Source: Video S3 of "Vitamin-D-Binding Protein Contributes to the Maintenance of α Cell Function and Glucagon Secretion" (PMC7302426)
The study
The authors compare mice lacking DBP in the whole body (DBP−/−) with DBP+/+ littermates, and test whether DBP affects the structure, activity and hormone secretion of the islet's α, β and δ cells.

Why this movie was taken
It belongs to a pair of recordings made to examine δ cell activity, one per genotype. From the file order this should be the control, a DBP+/+ islet; the frames carry no label, so the genotype is not fully certain. An isolated mouse islet was loaded with the calcium dye Fura2 and imaged on a spinning disk microscope with a 10x objective, first in 5 mM glucose, then after a switch to 17 mM glucose. Grey level is the Fura2 calcium signal; the paper plots the 340/385 nm ratio, but does not say whether the movie shows the ratio. Single panel, cropped to one islet. No cell type is marked. Playback is 40 frames per second; the real frame interval, time of the switch and scale are not given.

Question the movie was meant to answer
What calcium activity do cells in the islet show in 5 mM glucose, and what, if anything, changes after the switch to 17 mM?

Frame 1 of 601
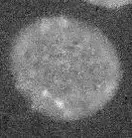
The islet is a ball of coupled endocrine cells. In mouse islets, mostly β cells fill the core, while α and δ cells lie mainly in the outer mantle. β cells metabolise glucose to ATP, which closes KATP channels; the membrane depolarises, voltage-gated calcium channels open and calcium entry triggers insulin release. Gap junctions make β cells fire together, usually above about 7 mM glucose. δ cells have a lower threshold, amplify calcium entry by releasing it from internal stores, and secrete somatostatin, which restrains both neighbours. α cells tend to be active when glucose is low. The step from 5 to 17 mM therefore tests which cells are already active and which are recruited.

At the start, presumably in 5 mM glucose, most of the islet looks quiet: the Fura2 signal is fairly even and low across the core, with no large group of cells elevated together. A few cell-sized spots stand out near one edge, with fainter patches elsewhere in the rim. Their mantle position fits α or δ cells with raised calcium, but uneven dye loading could look the same if this is not a ratio image. One frame cannot separate these; cells that are truly active should flicker over time.

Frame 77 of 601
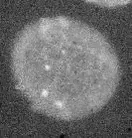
Single cells switch on by themselves while the β-cell mass stays quiet. The clearest is a compact, cell-sized spot, indistinguishable from its surroundings through frame 73, raised by 75 and strong at 77, well inside the islet outline. It is not the first: another core cell flashes weakly around frame 19, and a pair of neighbouring spots on that side of the core flashes at 57, gone by the next look. Uneven dye loading would not appear so suddenly, so these are probably real calcium spikes. The surrounding tissue does not follow, which argues against coupled β cells: in other islet work, quiet β cells hold excitable neighbours down through gap junctions. About half of mouse δ cells have few or no gap junctions with β cells and fire on their own below the β-cell threshold (PMC13423930), so δ cells fit well; α cells are also possible. Their position does not rule out mantle cells, since a 10x objective blurs together cells at different depths.

The two spots near the edge persist, one somewhat brighter than at the start. They could be cells holding calcium high or firing repeatedly, but steady brightness still allows heavy dye loading. With no islet-wide rise, there is no sign yet of a response to 17 mM glucose.

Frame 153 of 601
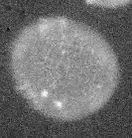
The lone active cell fires again, so it spikes repeatedly rather than once. It stays high through frame 79, is back near baseline by 81, then fires a second, shorter spike at 133–135. Each abrupt rise and fall confirms a calcium transient rather than heavy dye loading; the decline probably reflects closing calcium channels while pumps send calcium out of the cell and back into the ER. Two other core cells also spike, one at 81–83 and one at 87, each at its own time. None recruits the β-cell network. Rare, unsynchronised spikes of this kind at 5 mM glucose are a pattern used to identify δ cells, so δ is the best guess, though α cells or isolated β cells remain possible without a marker.

The two cells near the edge stay bright. One loses about a quarter of its contrast between frames 100 and 115 and recovers by about 129 while the other holds. That hints at independent calcium activity on a raised baseline and is hard to explain by loading alone, though focus could contribute. The core remains quiet, with no coordinated β-cell response, as expected if the islet is still in 5 mM glucose.

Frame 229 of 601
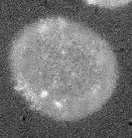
The β-cell network is still at rest while scattered single cells keep spiking. The core stays low through frame 229, with no wave or shared rise, so KATP channels are probably still open enough to hold most β cells hyperpolarised. Against this background the lone cell fires twice more, at 195 and again at 211. That makes four spikes so far, spaced irregularly, each with a quiet return. A second core cell spikes briefly at 159, 183, 193 and 199, out of step with the first. Separate timing means these cells are not driven by a shared network, which fits δ cells firing independently at 5 mM glucose; an α cell cannot be excluded. Spikes lasting only a frame or two are easily missed, so these counts are minimums.

Of the two bright cells near the edge, one holds its signal while the other slowly loses contrast against its surroundings. Neither shows a spike, so sustained calcium entry, damage and dye loading all remain possible.

Mantle cells beside them brighten gradually. This could be weak α- or δ-cell activity, but the islet's outline also drifts toward that side, and movement or focus could produce the same change.

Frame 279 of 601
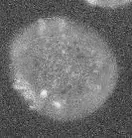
Β cells may be making their first response to the glucose step, a fall in calcium rather than a rise. The islet signal is level to frame 265, starts down at 267 and is about 9% lower by 279. The neighbouring islet falls over the same frames, while the bath outside does not darken. Two islets starting down together fits a change in the shared bath, and makes a local focus shift a poor explanation; a change in illumination is harder to exclude. In other islet studies, raised glucose first lowers cytosolic calcium: new ATP fuels SERCA pumps, which load calcium into the ER before enough KATP channels close to open voltage-gated calcium channels. That would fit a recent switch to 17 mM. A β-cell calcium rise soon after would support this reading.

The mantle patch near the two bright cells also dips, by about as much as the core, so it gives no sign of cells that escape the response. The two bright cells dip slightly too but stay above their neighbours. No strong solitary spike is seen after frame 229, so single-cell firing is sparse in this stretch, though brief spikes could be missed.

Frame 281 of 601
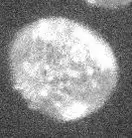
Β cells across the islet have now switched on together, the first coordinated response and the one expected from 17 mM glucose. Probably enough KATP channels have closed to depolarise the network; voltage-gated calcium channels then open, and gap junctions spread the excitation. The core and rim are quiet at frame 279 and already high by frame 280, and remain so at 281. This rise strengthens the earlier reading of the dip as ER calcium loading, though it does not prove it.

The background outside stays dark and the neighbouring islet does not brighten, which argues against a lamp or display change. A cut in the recording could still make the onset look faster than it was.

Recruitment is uneven: a broad band along one flank and patches at two other edges saturate, while areas between rise less. These groups may lead or respond more strongly, but no wave direction can be resolved. The massed β-cell signal now largely hides any separate α- or δ-cell activity, including the two bright cells.

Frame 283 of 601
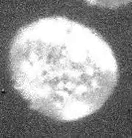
The β-cell network is still being recruited, and calcium keeps climbing two frames later. Groups already high at frame 281 have grown: two along one flank have merged into a continuous band, and many cells on the opposite side have joined. The earlier phrase "switched on together" was therefore too strong, because the response builds over several frames. Growth from several patches suggests multiple early-responding groups exciting coupled neighbours through gap junctions, rather than one wave crossing the islet. However, the saturated signal would make a rise in place look like spread.

Some cells lag. Cell-sized dark spots remain in the core, and one stretch of mantle barely changes, as does the neighbouring islet, so this is not a general brightening of the image. The dark cells could be β cells with a higher glucose threshold, α cells outside the coupled network, or cells with little dye. No δ-cell activity can be separated from the β-cell signal.

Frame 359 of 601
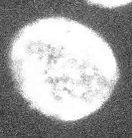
The β-cell network completes its recruitment, holds calcium high, then takes its first brief break. Most of the remaining rise is over by frame 296, when the lagging mantle along one flank has joined. A stretch on the opposite side waits at an intermediate level and then steps up between about 329 and 333, and another lagging stretch steps up at 341, so late groups join abruptly rather than drifting upward. The plateau fits a first-phase response, in which closed KATP channels keep β cells depolarised and calcium entering, a state that in other islets drives the initial burst of insulin release. It is interrupted at 349–351, when calcium falls together across the islet and returns by 353. The saturated area drops from about two thirds to two fifths. Repolarising potassium currents probably paused calcium entry through the coupled network. Saturation would hide smaller oscillations before this.

The neighbouring islet, still dim at frame 283, rises at 291 and is saturated by 297. Two islets without shared gap junctions respond to the same bath, each with its own lag. It starts to decline after about 353 without sharing the brief break.

Small dark patches persist at the same places in the core. They probably mark weakly responding or poorly loaded cells, perhaps including non-β cells, but low signal alone cannot identify α or δ cells.

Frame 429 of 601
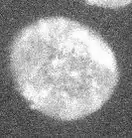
The β-cell network is already oscillating, with calcium falling between pulses a little further each time. After frame 359 it falls and snaps back repeatedly, with upstrokes at about 367, 379, 389, 399, 409 and 419, some 10 to 12 frames apart. The peaks decline only slightly while the troughs deepen, so the first-phase plateau breaks up into pulses rather than relaxing smoothly. In other mouse islets, β cells likewise pass from an initial transient to synchronised oscillations on a plateau (PMC3554663). Probably calcium channels open through the coupled cells, then potassium currents end each burst and pumps clear calcium into the ER and out of the cell. Somatostatin from δ cells could add restraint, but nothing here shows its release.

Repeated recovery argues against dye bleaching. β cells along one flank stay saturated in a band that narrows at each trough. The neighbouring islet follows another course, with pulses at about 379 and 397 and then a quiet stretch from about 409, so each has its own rhythm.

Small bright spots emerge in the core troughs; they could be δ cells or slow-clearing β cells. One core cell that spiked alone before the rise now adds conspicuous peaks at 401 and 409 but is weaker in other pulses, so it may keep a partly separate pattern, as a δ cell might.

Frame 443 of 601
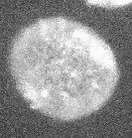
The β-cell network runs another cycle of its oscillation: calcium surges across most of the islet and falls again. The rise is abrupt, between frames 429 and 431, about 12 frames after the previous one. Calcium stays high to about 434, then decays to slightly below its starting level by 443, the deepest trough so far. In other islets, such pulses are bursts of electrical activity: calcium channels open through the coupled network, then calcium-activated potassium currents and partial KATP reopening end the burst while pumps clear calcium. They typically accompany pulsatile insulin release. The frame interval is unknown, so this cannot be classed as a fast or slow oscillation.

The neighbouring islet stays low through this surge and brightens from about 437 as this one falls, so each has its own rhythm, and a lamp change is ruled out.

β cells along one flank remain partly saturated, hiding much of the pulse there. Several cell-sized spots stay bright after the fall. One near the opposite flank is one of the two cells that were bright from the start, and it barely falls; the other of that pair drops with the network, so it is now behaving like a coupled cell. The spots in the core could be δ cells with sustained calcium or slow-clearing β cells.

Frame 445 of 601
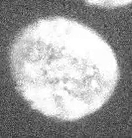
The β-cell network fires the next pulse of its running oscillation. Calcium is low at frame 443 and high across most of the islet by about 444, some 13 to 14 frames after the previous onset, slightly longer than the earlier gaps of 10 to 12. It remains high at 445. The upstroke takes about one frame, whereas the last fall took several. This fits regenerative opening of voltage-gated calcium channels, spread through gap junctions, followed by slower clearance by pumps. Glucose probably keeps enough KATP channels closed for the network to re-fire as the currents that ended the last burst decay.

Recruitment is uneven again: β cells along both flanks saturate, while parts of the core and one stretch of mantle rise less. No starting point or wave direction can be resolved.

The core cell that fired alone at 75, 133, 195 and 211 now rises with the pulse, above its immediate surroundings, and was low with them in the trough. A coupled δ cell could do this: δ cells with more gap junctions follow the β-cell rhythm in other islets (PMC13423930). A β cell, or light from β cells above and below it, could look the same.

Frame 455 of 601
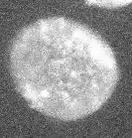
The β-cell network ends this pulse much as it ended the one before: calcium stays high through frame 447, falls sharply by about 448, then more slowly to a trough by 455 as deep as the last. A high phase of about four frames in both pulses fits a repeating burst cycle. Probably potassium currents end the burst across the coupled cells, calcium entry stops, and pumps clear what remains, giving the slower tail. The neighbouring islet brightens to about 451 while this one falls, then dims, so it runs a few frames out of step.

β cells along one flank hold calcium longest, but their saturated band narrows as it did in earlier troughs, so at least those at its margins share the rhythm.

The bright spots now behave differently. Several in the core fade late, fitting slow-clearing β cells. One cell near the opposite flank, bright since the first frame, stays close to saturation throughout as its neighbours drop. It could be a δ cell with sustained calcium, a damaged cell or a heavily loaded one. Its former partner falls with the network to below its own level at the start, so heavy dye loading alone cannot explain how bright that partner was then.

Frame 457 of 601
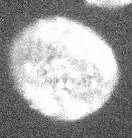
The β-cell network fires again, keeping a fairly regular rhythm. Calcium is at its trough at frame 455 and high across most of the islet by about 456, some 12 frames after the previous onset and close to the earlier intervals of 10 to 14. The upstroke again fits within about one frame, so gap junctions probably carry regenerative calcium-channel opening through the network faster than the movie can resolve. The neighbouring islet dims slightly as this one fires, so each islet still appears to keep its own cycle.

Recruitment is again uneven: both flanks saturate, while parts of the core and the same stretch of mantle rise less, suggesting stable differences in excitability, coupling or dye signal.

The cell that stayed high through the trough is now lost among its saturated neighbours. Because it was already near the ceiling before this pulse, any extra rise in it would be hidden; a δ cell remains possible, but no independent rhythm can be followed.

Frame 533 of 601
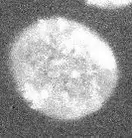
The β-cell network keeps firing shared pulses, now a little faster. After frame 457 calcium surges again at about 469, 479, 487, 497, 507, 517 and 525, an average of just under 10 frames apart, against 12 to 14 in the preceding cycles. The troughs are also shallower than at 443 and 455. More frequent bursts probably mean that the potassium currents ending each burst decay sooner, or that glucose metabolism now holds more KATP channels closed; either would keep calcium, and probably insulin release, higher on average. The neighbouring islet pulses on its own schedule, mostly about 12 frames apart and out of step.

β cells along one flank keep a large saturated area in every trough, so the amplitude of their pulses remains partly hidden.

In the core, one cell-sized spot stays brighter than its neighbours in each trough but rises and falls in step with them, with a smaller swing. It was no brighter than its surroundings before the network switched on, so heavy dye loading is unlikely. A persistently active β cell or a coupled δ cell fits better. Another core cell, one that spiked alone in low glucose, stands out strongly at 511–521 and not in most other pulses. It is the better candidate for partly independent, possibly δ-cell, activity.

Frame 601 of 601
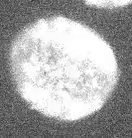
The β-cell network is still oscillating when the recording ends, and it has sped up. Upstrokes come at about 537, 545, a weaker one at 555, then 561, 567, 573, 579, 587, 595 and 601, so the interval shortens from 8 to 10 frames to about 6 to 8. 17 mM glucose therefore supports sustained, increasingly frequent pulses, probably because the currents that end each burst decay sooner or are weaker. Each peak recruits the same flanks most strongly, while parts of the core and one mantle stretch rise less.

The neighbouring islet, out of step until about 555, now pulses nearly frame for frame with this one. The islets share a bath but no gap junctions, so a shared diffusible or flow signal is possible, but two similar rhythms could also align by chance. Scattered light from this islet is unlikely, since earlier pulses of similar size did not appear there.

The bright core cell stays above its neighbours in the troughs while pulsing with them. The spot near the opposite mantle, bright since the first frame, remains near the ceiling. Either could be a δ cell or a persistently active β cell.

Overall, 5 mM glucose shows repeated, unsynchronised single-cell spikes, and 17 mM probably recruits the β cells into a broad plateau, then accelerating pulses. δ-cell identity cannot be proved without a marker.

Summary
In mouse islets, glucose metabolism closes β-cell KATP channels, calcium enters and triggers insulin release, and gap junctions coordinate the cells. δ cells can act at lower glucose and restrain their neighbours with somatostatin. Here the islet as a whole stayed quiet to about frame 265, but single core cells spiked on their own: one at 75–79, 133–135, 195 and 211, and at least two others at different times. Two cells near the edge kept high signal. Calcium dipped about 9% at 267–279 in this islet and its neighbour, possibly through ER calcium uptake after the switch. It then rose across most of the islet at about 280, building from several patches to about 296, with late mantle stretches joining at about 331 and 341. This plateau, probably the β-cell first-phase response to 17 mM glucose, first broke at 349–351. Shared pulses followed to the end, with upstrokes faster than decays, consistent with regenerative calcium entry and slower clearance. They came 10 to 14 frames apart to about 457, just under 10 to 525, and 6 to 8 after 555. Real times are unknown.

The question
Largely answered for the islet, partly for δ cells. Before the rise, presumably in 5 mM glucose, a few cells fired brief, unsynchronised spikes, a pattern used to identify δ cells. After the presumed switch, most of the islet responded: a dip, onset at 279–281, a plateau to about 347, then accelerating pulses to 601. The switch is inferred from the response, not marked. δ-cell identity is unproven, because no marker is present, and the saturated β-cell signal hides much single-cell activity afterwards. One islet, probably DBP+/+, also cannot show what DBP does.

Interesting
First, the core cell with four solitary spikes later rises with the shared pulses, while another early spiker stands out in only some (401, 409, 511–521). In other work, some δ cells fire independently below the β-cell threshold and others follow β cells through gap junctions (PMC13423930). Confidence in the spikes is high, in identity low to moderate. δ-cell-restricted GCaMP with gap-junction block would test this.

Second, the two cells bright at frame 1 part ways: one stays near saturation in every trough, while the other pulses and at 455 falls below its starting level, so its early brightness was not heavy loading alone. Confidence in the pattern is high, in its cause low. Calibrated ratio imaging followed by hormone staining would test this.

Third, pulses nearly double in frequency by the end, and the neighbouring islet, earlier out of step, pulses with this islet after about 555. Confidence in both is high, in a shared cause low, since similar rhythms can align by chance. Longer recordings of several islets, together and apart, with bath flow varied, would test this.

